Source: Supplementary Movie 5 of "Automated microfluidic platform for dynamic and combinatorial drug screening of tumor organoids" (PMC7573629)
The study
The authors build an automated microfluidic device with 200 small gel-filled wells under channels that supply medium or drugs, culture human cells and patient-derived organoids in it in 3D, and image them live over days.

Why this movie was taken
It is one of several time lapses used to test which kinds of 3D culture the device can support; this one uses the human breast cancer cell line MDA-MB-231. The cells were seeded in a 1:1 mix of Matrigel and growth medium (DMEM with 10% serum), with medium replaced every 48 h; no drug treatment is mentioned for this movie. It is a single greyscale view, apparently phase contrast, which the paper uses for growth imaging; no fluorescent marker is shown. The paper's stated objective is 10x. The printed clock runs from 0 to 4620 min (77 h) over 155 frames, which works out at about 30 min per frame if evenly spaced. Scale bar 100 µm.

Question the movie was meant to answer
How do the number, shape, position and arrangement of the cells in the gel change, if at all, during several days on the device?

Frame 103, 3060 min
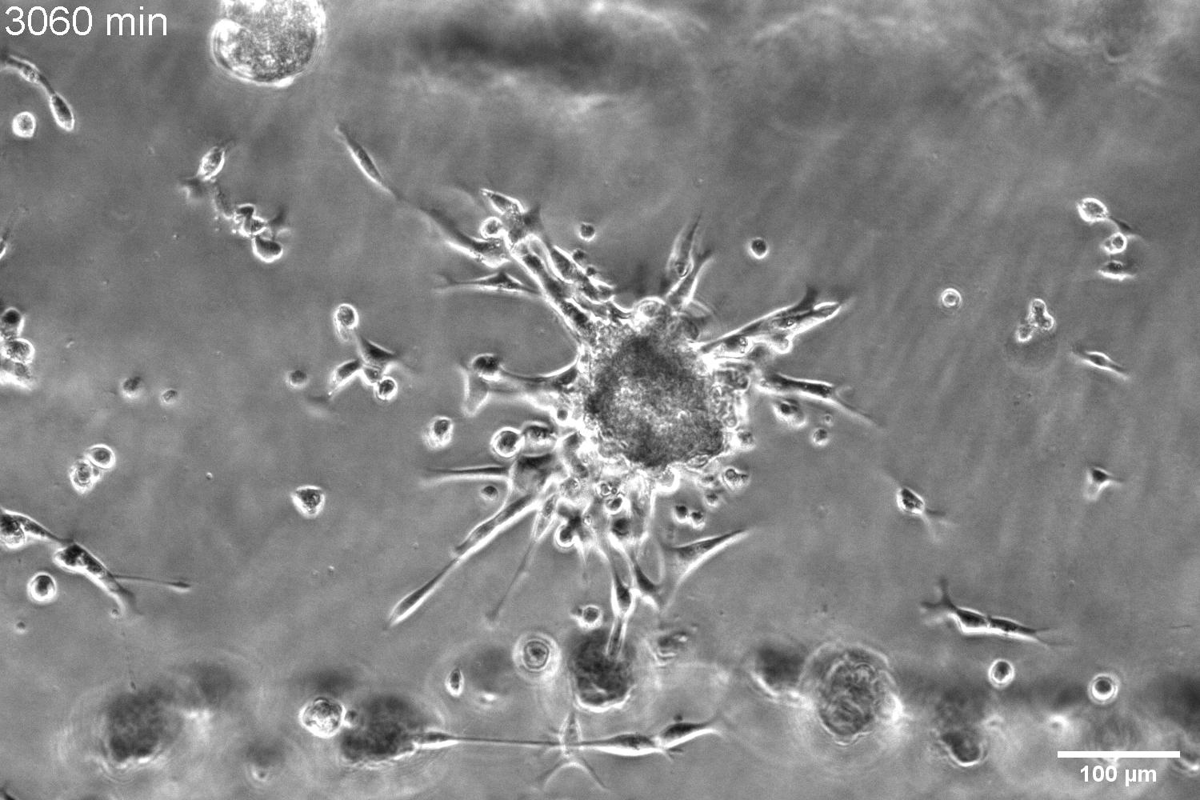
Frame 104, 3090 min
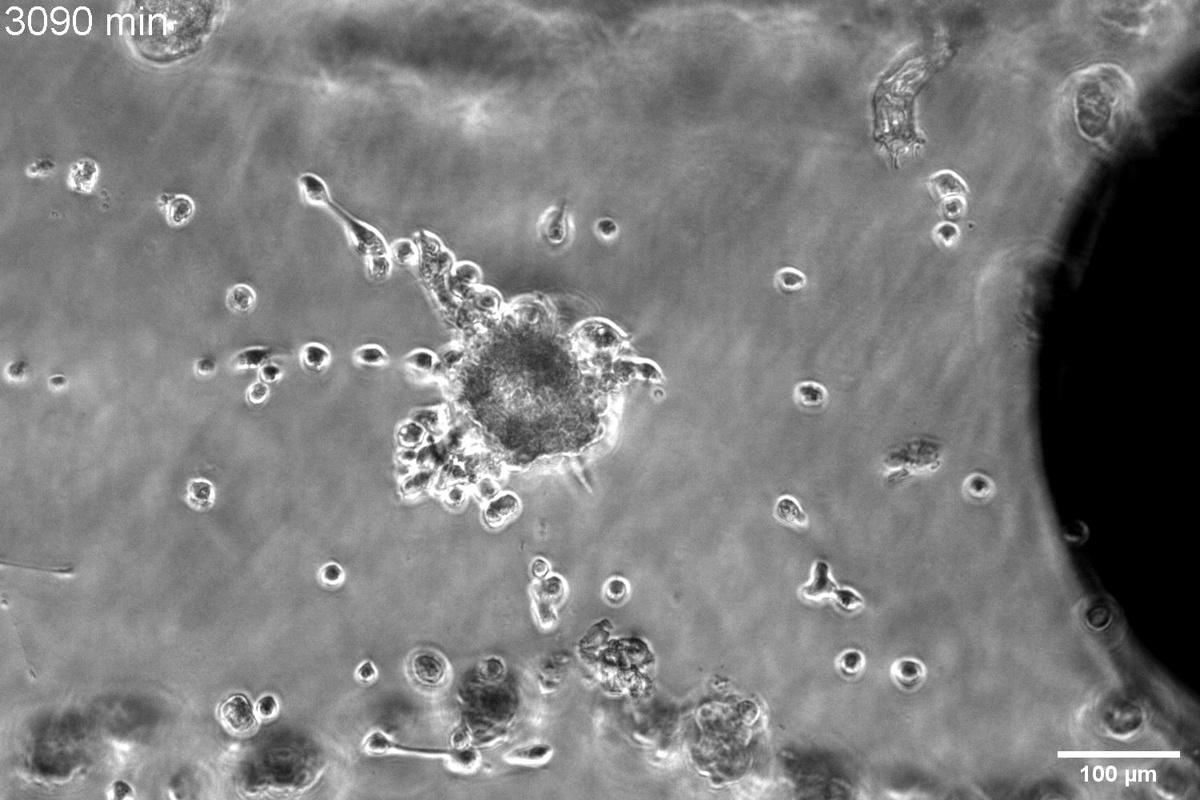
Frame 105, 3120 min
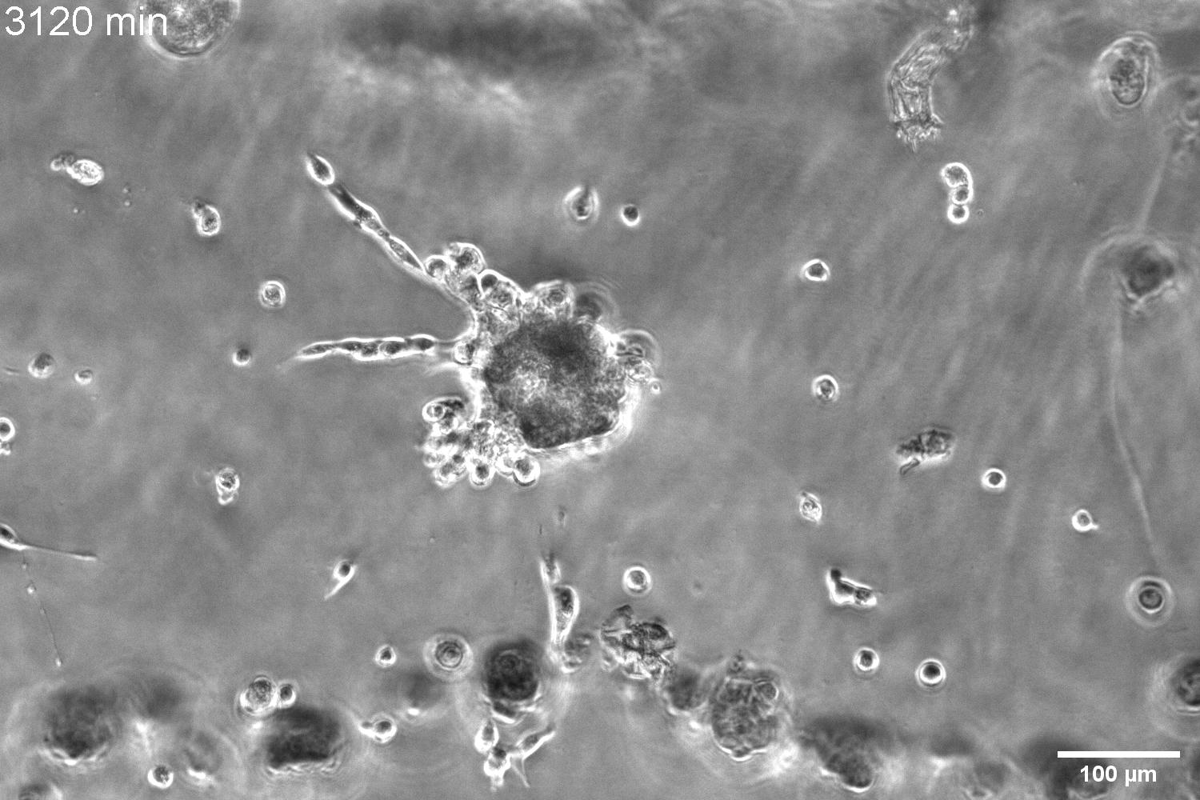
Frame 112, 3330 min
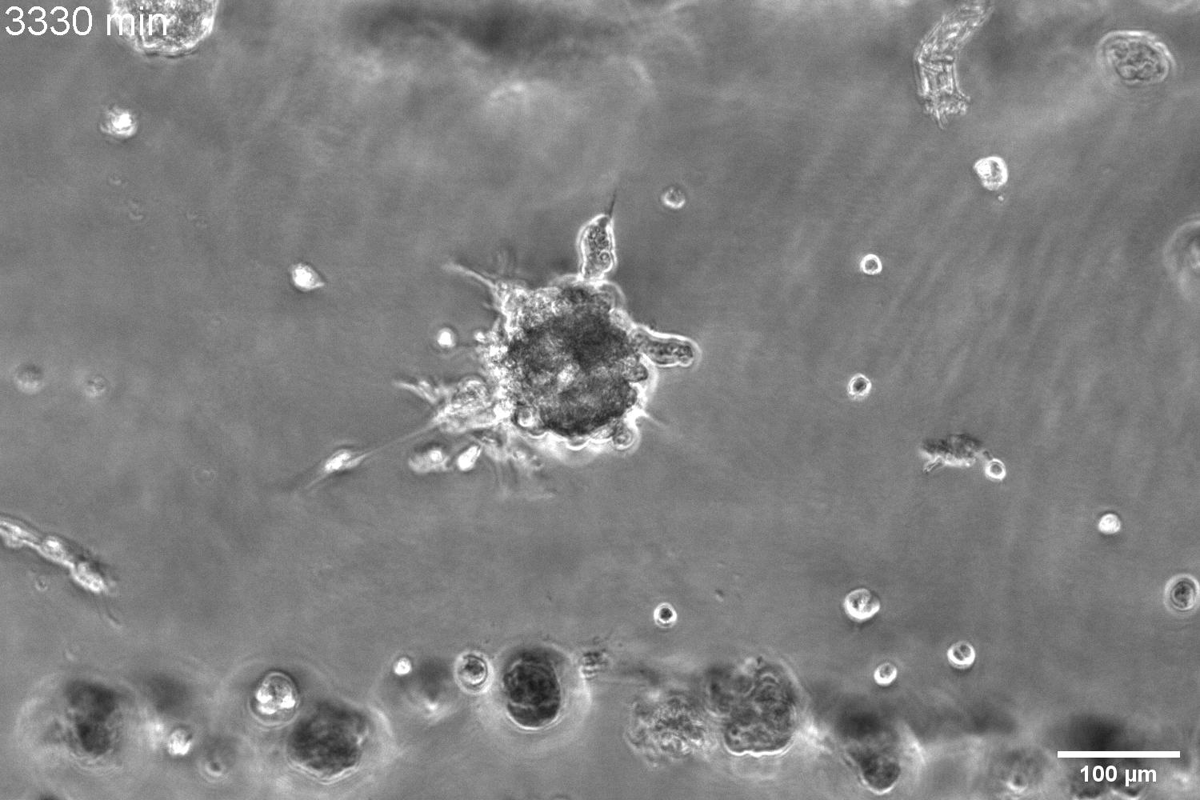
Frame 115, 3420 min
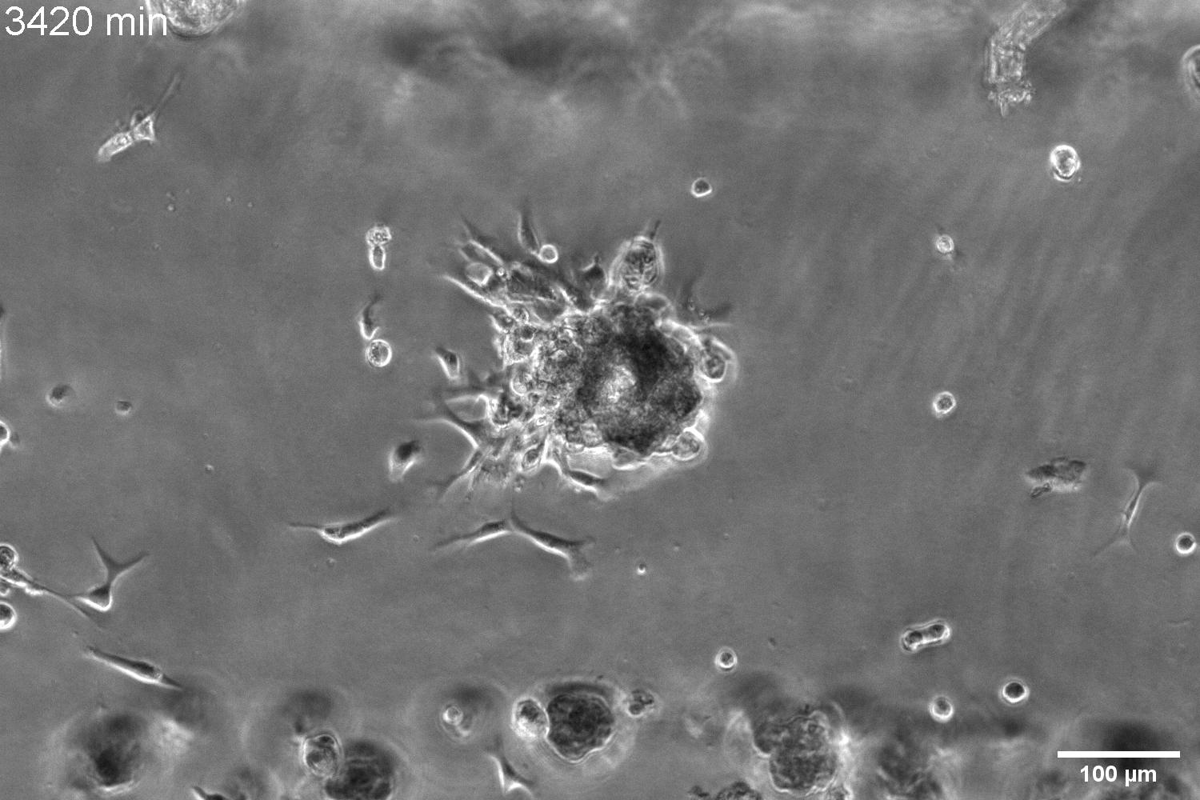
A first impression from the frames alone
Near-synchronous, reversible loss of spread shape, starting before the bubble is in view. Seen: many cells left of and below the core round up between 3030 and 3060 min in sharp focus, with only a small shared shift. By 3090 min most strands have collapsed, a dark curved body (probably a gas bubble) is present and the gel is displaced unevenly. Some trains realign by 3120 min, but broad spreading returns only around 3390 min, when the field re-expands. Known: spread shape depends on adhesion and matrix resistance, and cooling or medium handling can also cause rounding. Inference: the cells may respond to loss of matrix tension before deformation is obvious, which would make this an accidental compress-and-release experiment with recovery in the same cells. The early rounding is the unexplained part.

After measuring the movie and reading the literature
Cancer cells retract during an apparent bubble accident
In one movie, about 51 hours in, breast cancer cells spreading from a cluster pulled in their strands at about the time the gel was pushed out of shape, apparently by a gas bubble, and new strands grew over the next several hours; which came first, and why, cannot be told.

The key tests for the first reader's idea are missing or went against it. Shape against local strain could not be measured, no cell was followed through the whole event, no device log is available, and a count of detached round cells does not confirm rounding at 3060 min (7 of 23 before, 9 of 29 after). What follows describes one event in one movie.

By about 50 h this MDA-MB-231 aggregate had a wide halo of strands and branched cells. Between 3030 and 3060 min strands and several left-hand cells shortened by eye with focus unchanged. Connected strand area, which had been rising, fell from 164k to 120k pixels, back to its level two to three hours earlier, then to 62k at 3090 min. Detached cells are clearly rounder only from 3090 min (15 of 32, later 19 of 26). The collapse is real; its first step is partial.

The first reader thought rounding preceded deformation. That is not shown. In five of five earlier intervals landmark spread was 2-3 px; from 3030 to 3060 min it was 10.8 px (26 landmarks, at least 4 of them stationary specks). The core and lower band moved together, but four features, two at left and two at upper right, moved differently. So the gel was probably already moving, and frames 30 min apart cannot order the two.

Recovery also differs from the first account. The dark body is out of view by 3120 min, yet rounding deepens until about 3240-3270 min, partly through focus loss. Left cells become less round (7 of 9 to 4 of 9) and grow protrusions at 3300-3360 min, before the field re-expands at 3390 min; right cells follow at 3420-3480 min. Detached cells were mostly round again at 3510 min (14 of 23), so the firm recovery is that of the strand network, from 45k to 126k pixels.

The likeliest cause is a fluidic accident: the paper describes channel bubbles, their removal by pressure, and 48-h feeding, and the view was refocused at exactly 48 h. A bubble-like body is seen in one of four other movies, none with spread cells. Tension loss, pressure, flow, temperature and tearing are not separated.

The paper does not mention it in the passages read; Supplementary Fig. 4b samples days on either side. Retraction after strain is known in 3D fibroblasts (PMC3531413), while mild compression has the opposite effect on MDA-MB-231 cells (PMC8907972). This is best read as an unreported culture accident of a known kind, and a caution against treating frames 103-118 as undisturbed growth.

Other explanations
(1) Medium change, temperature drop or flow shear near the scheduled feed, with the bubble as a by-product: for, the refocus and field change at exactly 2880 min (48 h) and 48-h feeding; against, the network grew for 150 min after 2880 min. Needs device logs, which are not available. About 0.35 as a contributor, not exclusive of the bubble. (2) Direct tearing of strands and gel: for, strand collapse and bead-like cell trains at 3090 min; against, first retraction by eye with displacements of about 25 um or less. About 0.3 as a contributor at 3090 min. (3) Focus or plane change only: against, equal sharpness at 102 and 103; it may exaggerate 107-113. Under 0.05 for the collapse. (4) Ordinary protrusion turnover: for, detached-cell roundness at 3060 min lies within baseline; against, network area reverses a growing trend and then collapses. About 0.2 for the 3060-min step alone, 0.03 for the whole event. (5) Toxicity or death: against, strand regrowth by 3540-3750 min. About 0.03.

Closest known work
Nearest, opened at passages: PMC3531413: fibroblasts in 3D collagen retract protrusions within 30 min of a 5-10% stretch, some staying retracted and some reinforcing afterwards; the authors attribute depolymerisation to excess stretch or compression. Same: mechanically evoked retraction in 3D, sometimes with regrowth. Different: fibroblasts, collagen, controlled stretch, confocal. What is left as new is only one uncontrolled instance in carcinoma cells in Matrigel, lasting hours. Opposite result, opened at passages: PMC8907972, mild sustained compression enlarges MDA-MB-231 cells and lamellipodia; this speaks against compression alone as the cause. Opened at passages: PMC13768457, MDA-MB-231 spheroids pull matrix inward and protrusions extend and retract with no imposed deformation. Abstract openings only, not opened: PMC2917357, transient stretch lowers F-actin and stiffness; PMC3897642, tension release disturbs adhesions in tendon constructs; PMC6632054, bubbles can damage cells in microfluidic culture.

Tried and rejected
Whole-image phase correlation failed across the event. Linear strain fits had 13-82 px median residuals at 102->103, 103->104 and 113->114. Strict forward-backward landmarks also fail at 103->104 (25 matches, IQR 109 px), so no strain is given there. Detached-cell roundness did not confirm rounding at 103. Shape against strain, tracking the same cells through both jumps, and any log of valves, medium or temperature could not be obtained. The faint curved edge at lower right in frames 1-20 is undecided as an earlier bubble. Searches on gel unloading and cold or medium-change rounding gave no closer match.

